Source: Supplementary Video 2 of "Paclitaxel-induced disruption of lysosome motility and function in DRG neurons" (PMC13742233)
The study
The authors give mice the chemotherapy drug paclitaxel or vehicle, culture their dorsal root ganglion (DRG) sensory neurons, and examine lysosomes and related signalling, including the MNK1/2-eIF4E pathway.

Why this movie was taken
It is one of a pair of live recordings, one per treatment. According to the figure legend, Video 2 is the vehicle condition and Video 1 paclitaxel; no treatment label is visible in the frames, so this rests on the file order and legend. C57BL/6 mice were injected every other day, neurons were cultured, and on day 4 in vitro they were stained for 1 h with LysoTracker Red DND-99 (red), a dye that marks acidic compartments, mainly lysosomes. Single panel, spinning-disk super-resolution microscope, 100× magnification. The methods give Z-stacks every 5 s for 5 min; no clock is printed and the number of distinct frames does not clearly match this. The text mentions imaging cell bodies, the legend counts axons; neither is labelled here. Scale bar 20 pixels.

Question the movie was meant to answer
How do lysosomes move in DRG neurons from a vehicle-treated mouse, for comparison with paclitaxel?

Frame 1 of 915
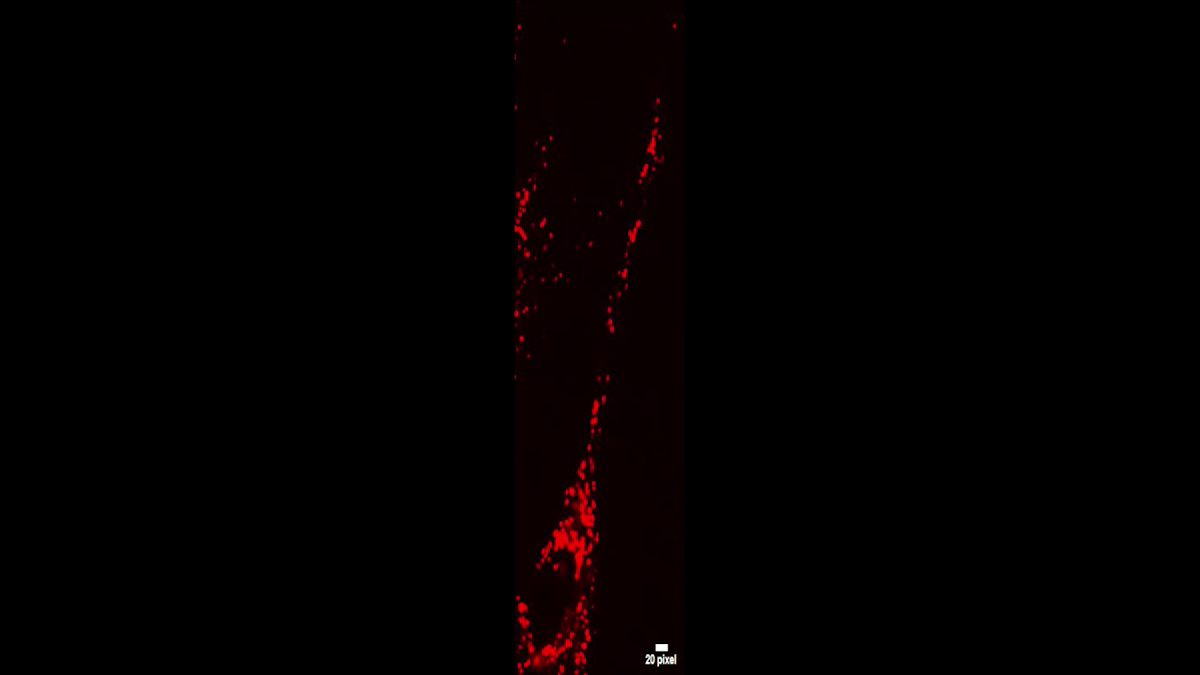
These cells sort acidic organelles between a crowded perinuclear store and a long, thin process. The culture comes from dorsal root ganglia, whose sensory neurons depend on lysosomes to break down worn proteins and organelles and to support nutrient signalling. A proton pump, the V-ATPase, acidifies the lumen, and LysoTracker, a weak base, becomes protonated and trapped there, so each punctum reports an acidic compartment, mostly lysosomes and probably some late endosomes. In neurons generally, kinesins carry these organelles outward along microtubules and dynein returns them toward the soma, while many others pause or jiggle in place. The recording asks how they move after vehicle treatment, as the baseline for paclitaxel, which binds microtubules and could disturb that traffic.

At the start, lysosomes crowd around a large unstained region, probably the nucleus, and pack most densely where the cell body tapers. From there they thin into a single file along the process, in small groups separated by gaps, as expected in a narrow neurite. Scattered puncta nearby probably belong to a neighbouring cell. No neuronal marker is present, so the spindly cell could also be glia or a fibroblast. The abundant, bright puncta show that many compartments hold acid; one frame cannot tell which are travelling.

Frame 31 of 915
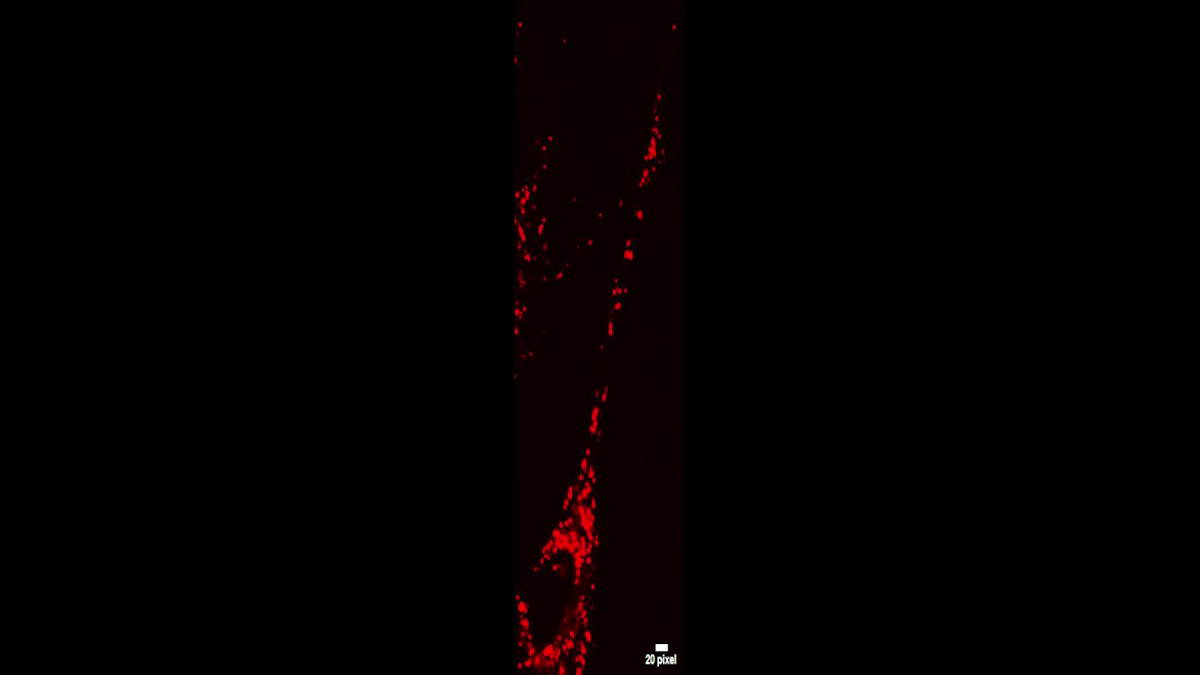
Lysosomes in the middle of the process are being redistributed, and the clearest shifts run toward the cell body. One clump slides somaward while a brighter punctum at its outer edge ends up slightly farther out. By the end a smaller punctum has also come away from the clump. The next group inward also shifts toward the soma and breaks into separate puncta. Faint puncta beside the process and the group near its far end barely move, so neither stage drift nor movement of the whole cell explains these shifts.

If this is an axon, whose microtubules point plus-end outward, dynein probably drives the inward steps and kinesin the outward one. Such neighbours parting suggests that each organelle recruits its own motors. The perinuclear store keeps its outline, with only local rearrangement, consistent with tethered or crowded lysosomes. Positions change in jumps because each held image is a separate time point, apparently 5 s after the last, so the clump covered its short distance, about 25-30 of the scale bar's pixels, in some 10 s. Matching individual puncta across such jumps stays tentative.

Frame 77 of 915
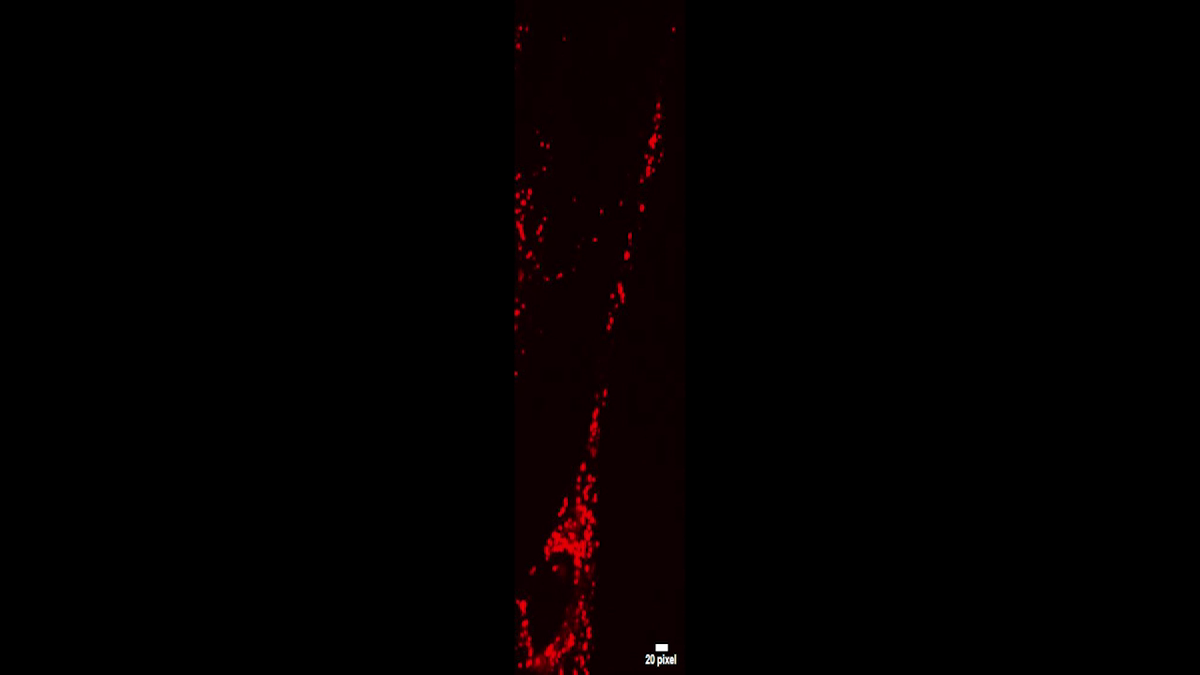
The cell is now reworking the edge of its perinuclear lysosome store, so tethering or crowding does not hold all of it still, as my last note leaned toward. In the tapering cytoplasm, the dense cluster on one side loosens and opens gaps, while the chain beside the probable nucleus draws into a compact limb, leaving a few puncta stranded beyond it. A short file along the opposite edge of the taper slides toward the nucleus in steps. This is probably dynein-driven, but the microtubule polarity here is unknown.

Dim puncta now occupy the gap where the process joins the soma; they could be arriving, leaving or coming into focus. Farther out, traffic is mixed: one isolated punctum edges outward as the tip of the distal group shifts inward. Most lysosomes still travel only short distances, and the scattered puncta beside the process stay nearly fixed, arguing against drift. Merging clumps may simply be overlapping, so fusion cannot be claimed.

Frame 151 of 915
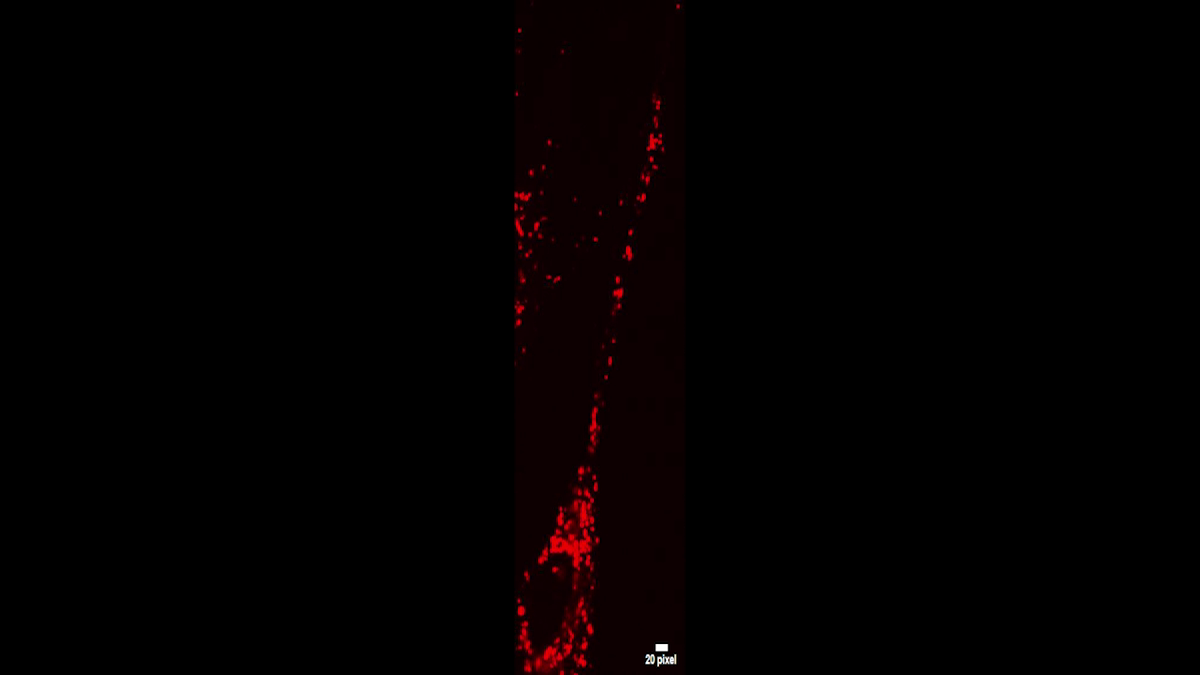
Lysosomes are now being exchanged along the process and around the probable nucleus, rather than only jiggling within their groups. One punctum leaves the soma-side group and steps outward into the empty stretch of process, followed by smaller ones; by the end a loose file spans that gap. Some probably came inward from the mid-process clump, whose inner members spread somaward. Far out, a lone punctum keeps moving away from the soma, with its longest step at the end, so outward transport reaches the distal process. If this is an axon, kinesin probably drives these runs, and delivery from the soma helps supply distal degradation.

In the cell body, the compact limb peels off the dense cluster and slides along the nuclear margin, as do the stranded puncta beyond it. The file on that flank continues toward the nucleus, while the main band and a punctum beside the nucleus hardly move. Mobile and anchored pools therefore seem to coexist, though identities across steps remain tentative.

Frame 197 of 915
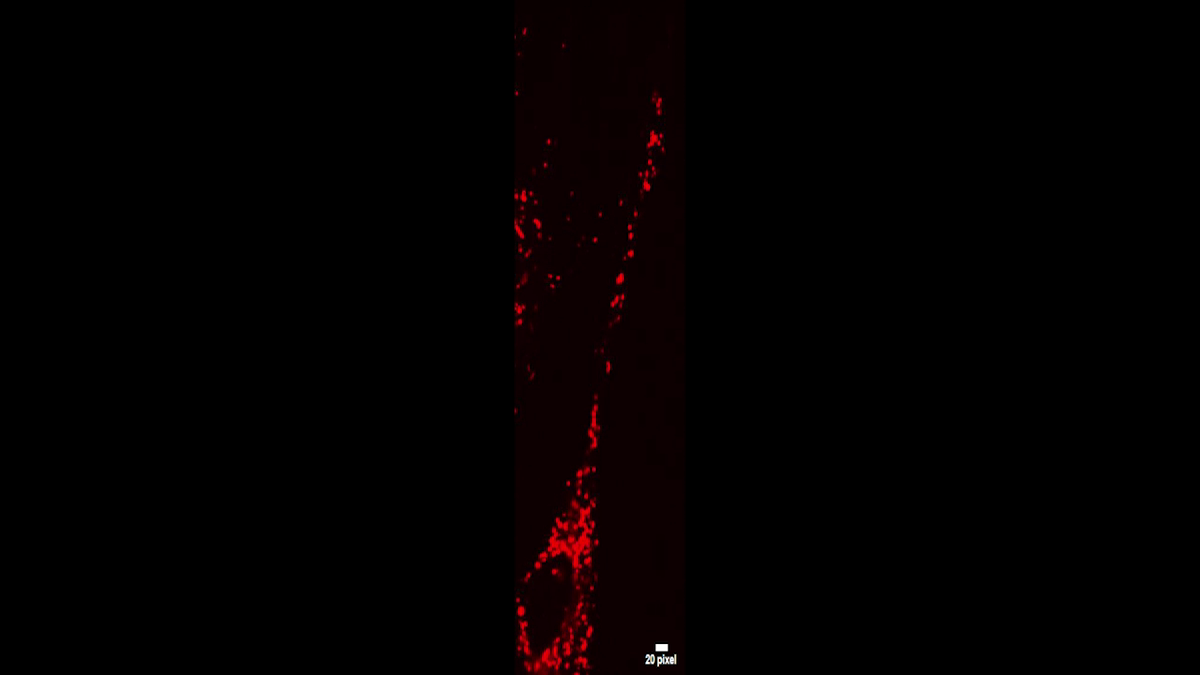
Neighbouring lysosomes now travel in opposite directions along the same stretches, so traffic is sorted organelle by organelle rather than by any bulk flow. In the outer process, one punctum leaves its group and steps toward the soma while the puncta beside it edge outward. Nearer the middle, another separates from its clump and moves somaward until it approaches the next group. Opposing kinesin and dynein activity probably explains this.

The tapering cytoplasm sorts the same way. The flank file closes on the dense band, but a punctum apparently from its tip runs outward toward the process, with its longest step last. Along the nuclear margin, the detached limb briefly reconnects with the band, then spreads into separate puncta reaching farther around the nucleus, so the store exchanges members at its edge.

The far distal punctum stalls, then disappears. It may have lost focus, acidity or dye, or moved away, so continued outward transport cannot be claimed. Puncta beside the process remain fixed.

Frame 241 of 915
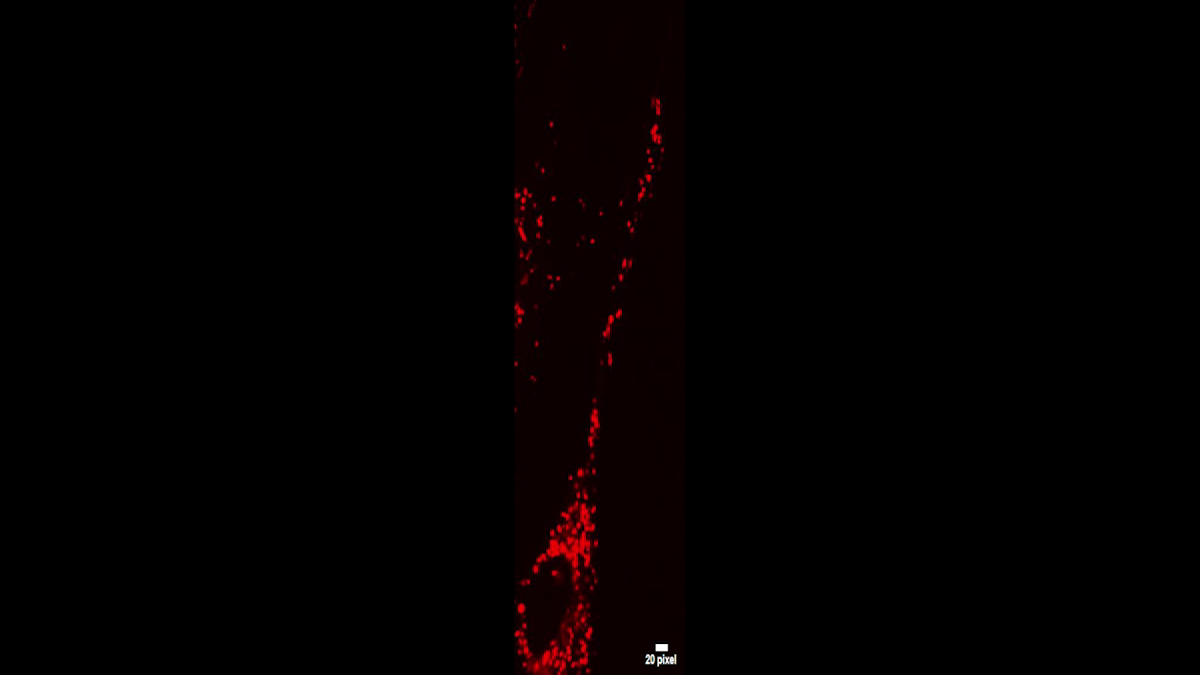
Inward transport now dominates the middle of the process, tipping the earlier balance of opposing runs toward the soma. The bright clump there breaks up, and most of its displacement comes early. A tighter group then re-forms closer to the cell body, while puncta from farther out follow in the same direction and leave a gap behind the leaders. The small trio beside the process holds its place, so this is transport along the process. If this is an axon, dynein probably drives it, returning mature lysosomes to the soma, though the sparse time points make identities uncertain.

Not all organelles join in: a lone punctum ahead of the group stays put, then edges outward at the end. The soma-side group also extends inward, with a punctum entering the gap before the cell body.

In the taper, the flank file and its neighbours loosen into separate puncta, while the limb along the nuclear margin creeps farther around. The dense band and the punctum beside the nucleus remain anchored.

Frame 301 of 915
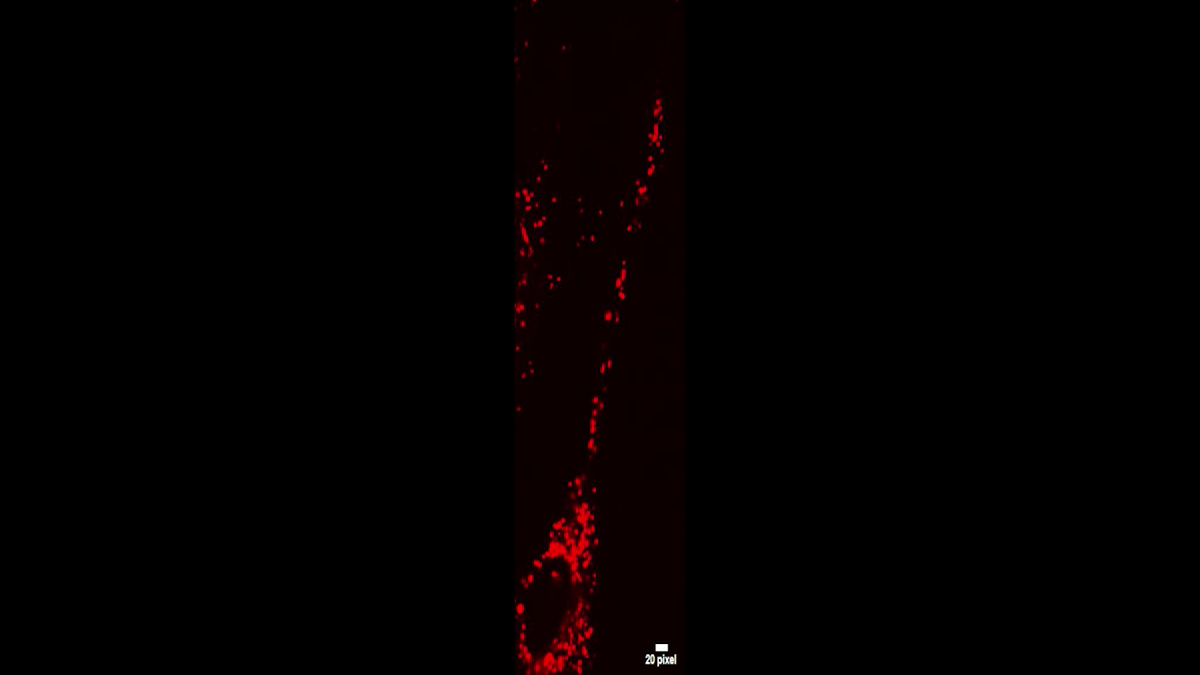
Transport in the middle of the process has reversed. The tight group that came inward splits into two small sets, and both step away from the soma. The leading set closes on the next group out by the end, erasing the gap opened earlier. Another punctum leaves the outer edge of the soma-side group and apparently runs outward across the bare stretch in two steps. If this is an axon, the balance has probably tipped from dynein to kinesin, so the earlier inward shift need not have committed these lysosomes to return to the soma.

Where the process meets the cell body, puncta instead creep toward the nucleus, and one joins the dense column, leaving a lysosome-poor neck behind. Separate puncta on one flank of the taper gather into a clump, while the limb breaks from the band and slides farther around the nucleus. The band's core, the punctum beside the nucleus and the trio beside the process hold still, again arguing against drift.

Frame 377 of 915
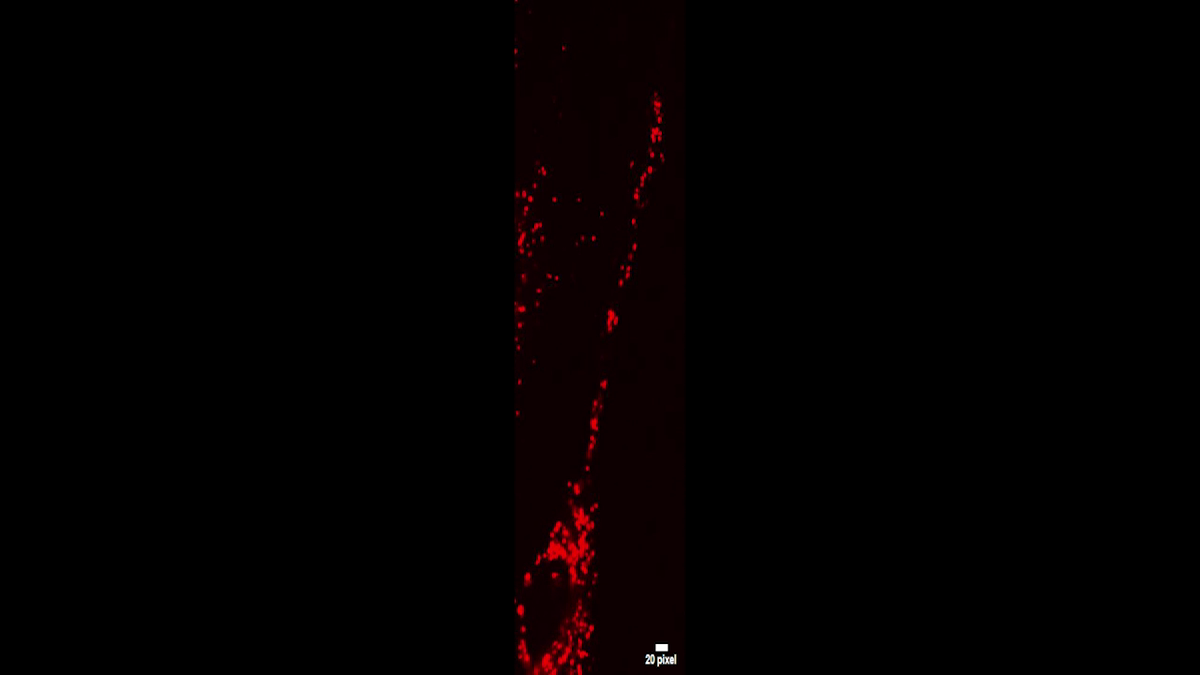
Lysosomes in the process are being exchanged between groups again, so the recent outward swing was brief. The bright mid-process clump steps back toward the soma and ends compact, while the stretch beyond it fills with a loose single file. These puncta probably came from both neighbouring groups. Meanwhile, one punctum that had lain still beside the outer process since the start sets off away from the soma: after a small first step it moves at every interval, parallel to the process, covering about 70 of the scale bar's pixels in roughly 25 s, the clearest sustained outward run so far. It may be in an unlabelled margin of the process or in a thin neurite alongside. If this is an axon, kinesin probably carries it, perhaps after release from a tether, while dynein returns the clump.

At the soma, a lysosome on the flank opposite the limb holds still, then moves inward with lengthening steps, suggesting that a paused organelle engaged its motors or came free of a tether. Another punctum appears at the lysosome-poor neck and then lies farther out, so that gap is crossed rather than blocked. The nuclear-margin limb partly retreats toward the dense band, whose core stays put.

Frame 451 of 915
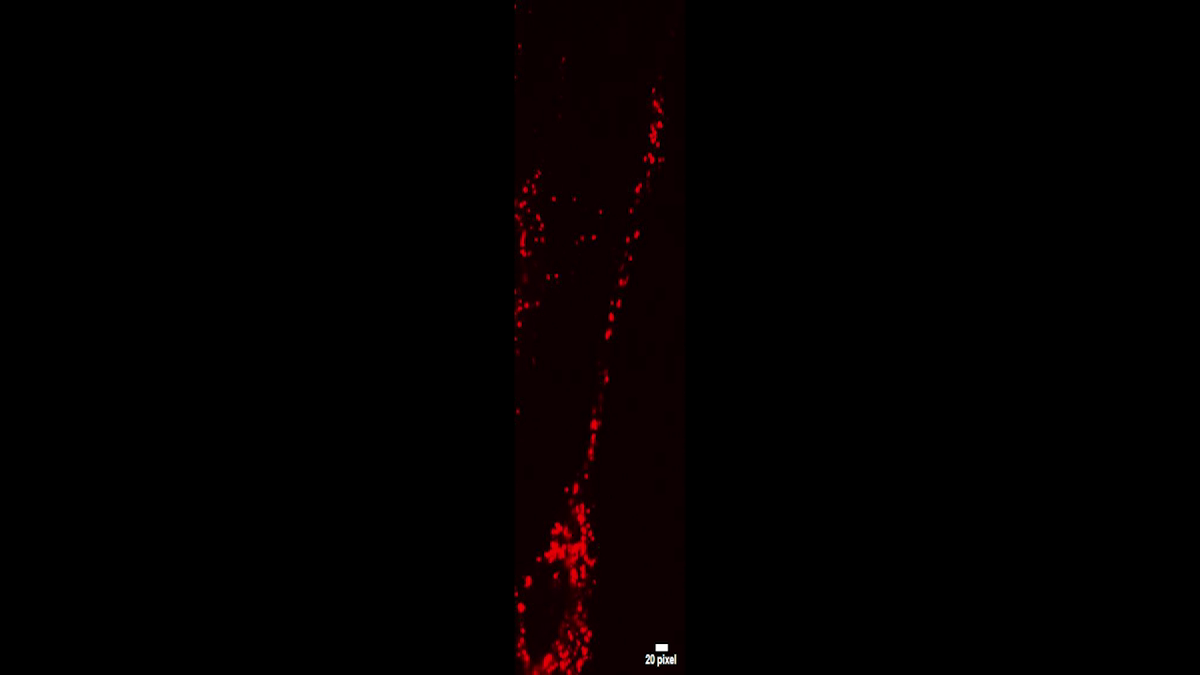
The mid-process clump now disperses, so its compact state was a temporary gathering rather than a stable assembly. It holds together at first, then loosens outward until its members form a spaced single file. If this is an axon, kinesin probably draws them out one at a time, though some may have come from neighbouring groups.

The lone punctum running alongside the outer process keeps going outward at every step, converges on the process and appears to enter the distal group, probably with one last, longest step. This extends the sustained run noted earlier without a pause, which favours processive kinesin transport if this is an axon, although its identity becomes uncertain among neighbours.

At the neck, a punctum steps toward the cell body and then backs away, so arrival there does not guarantee entry. Within the taper, puncta close the break between the upper cluster and the dense band, making a continuous column. The limb's outer member slides along the nuclear margin and is lost beside the next large punctum; overlap could mimic fusion. The band's core and the remaining puncta beside the process stay fixed.

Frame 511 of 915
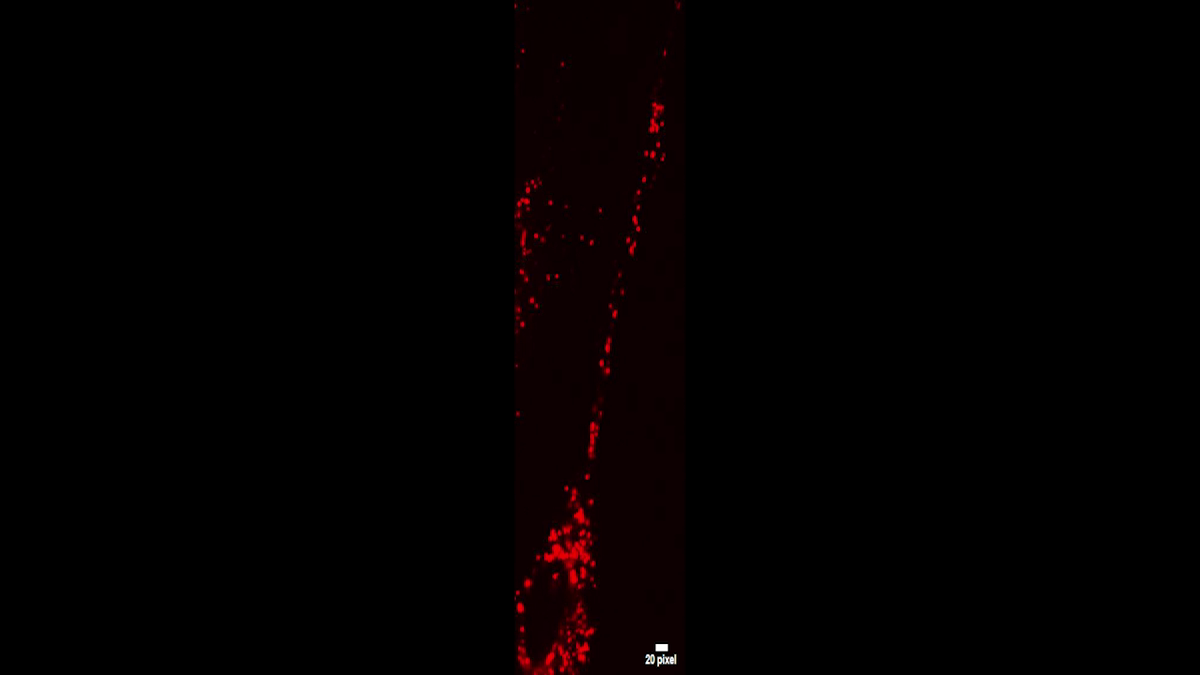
The dispersed lysosomes regroup: two strings in the process shift somaward at different times and gather, opening a bare stretch between them. The mid-process file advances in repeated small steps until it crowds against a punctum that barely moves except slightly outward. Farther out, members converge from both sides into a short chain. If this is an axon, dynein probably dominates the file, while the stalled punctum is tethered or pulled by opposing motors.

At the same time, the outermost punctum of the distal group leaves and runs outward in lengthening steps, so outward transport continues despite the inward shift. Another punctum appears still farther along the process; its origin is unseen.

The neck punctum again approaches the cell body and backs away, while one on the taper's flank moves out late. Inside, the column compacts near the neck but loosens beside the dense band, undoing the continuity seen earlier. The band's core and the lone punctum beside the process hold still, but the trio there loses a member, which steps away toward the probable neighbouring cell.

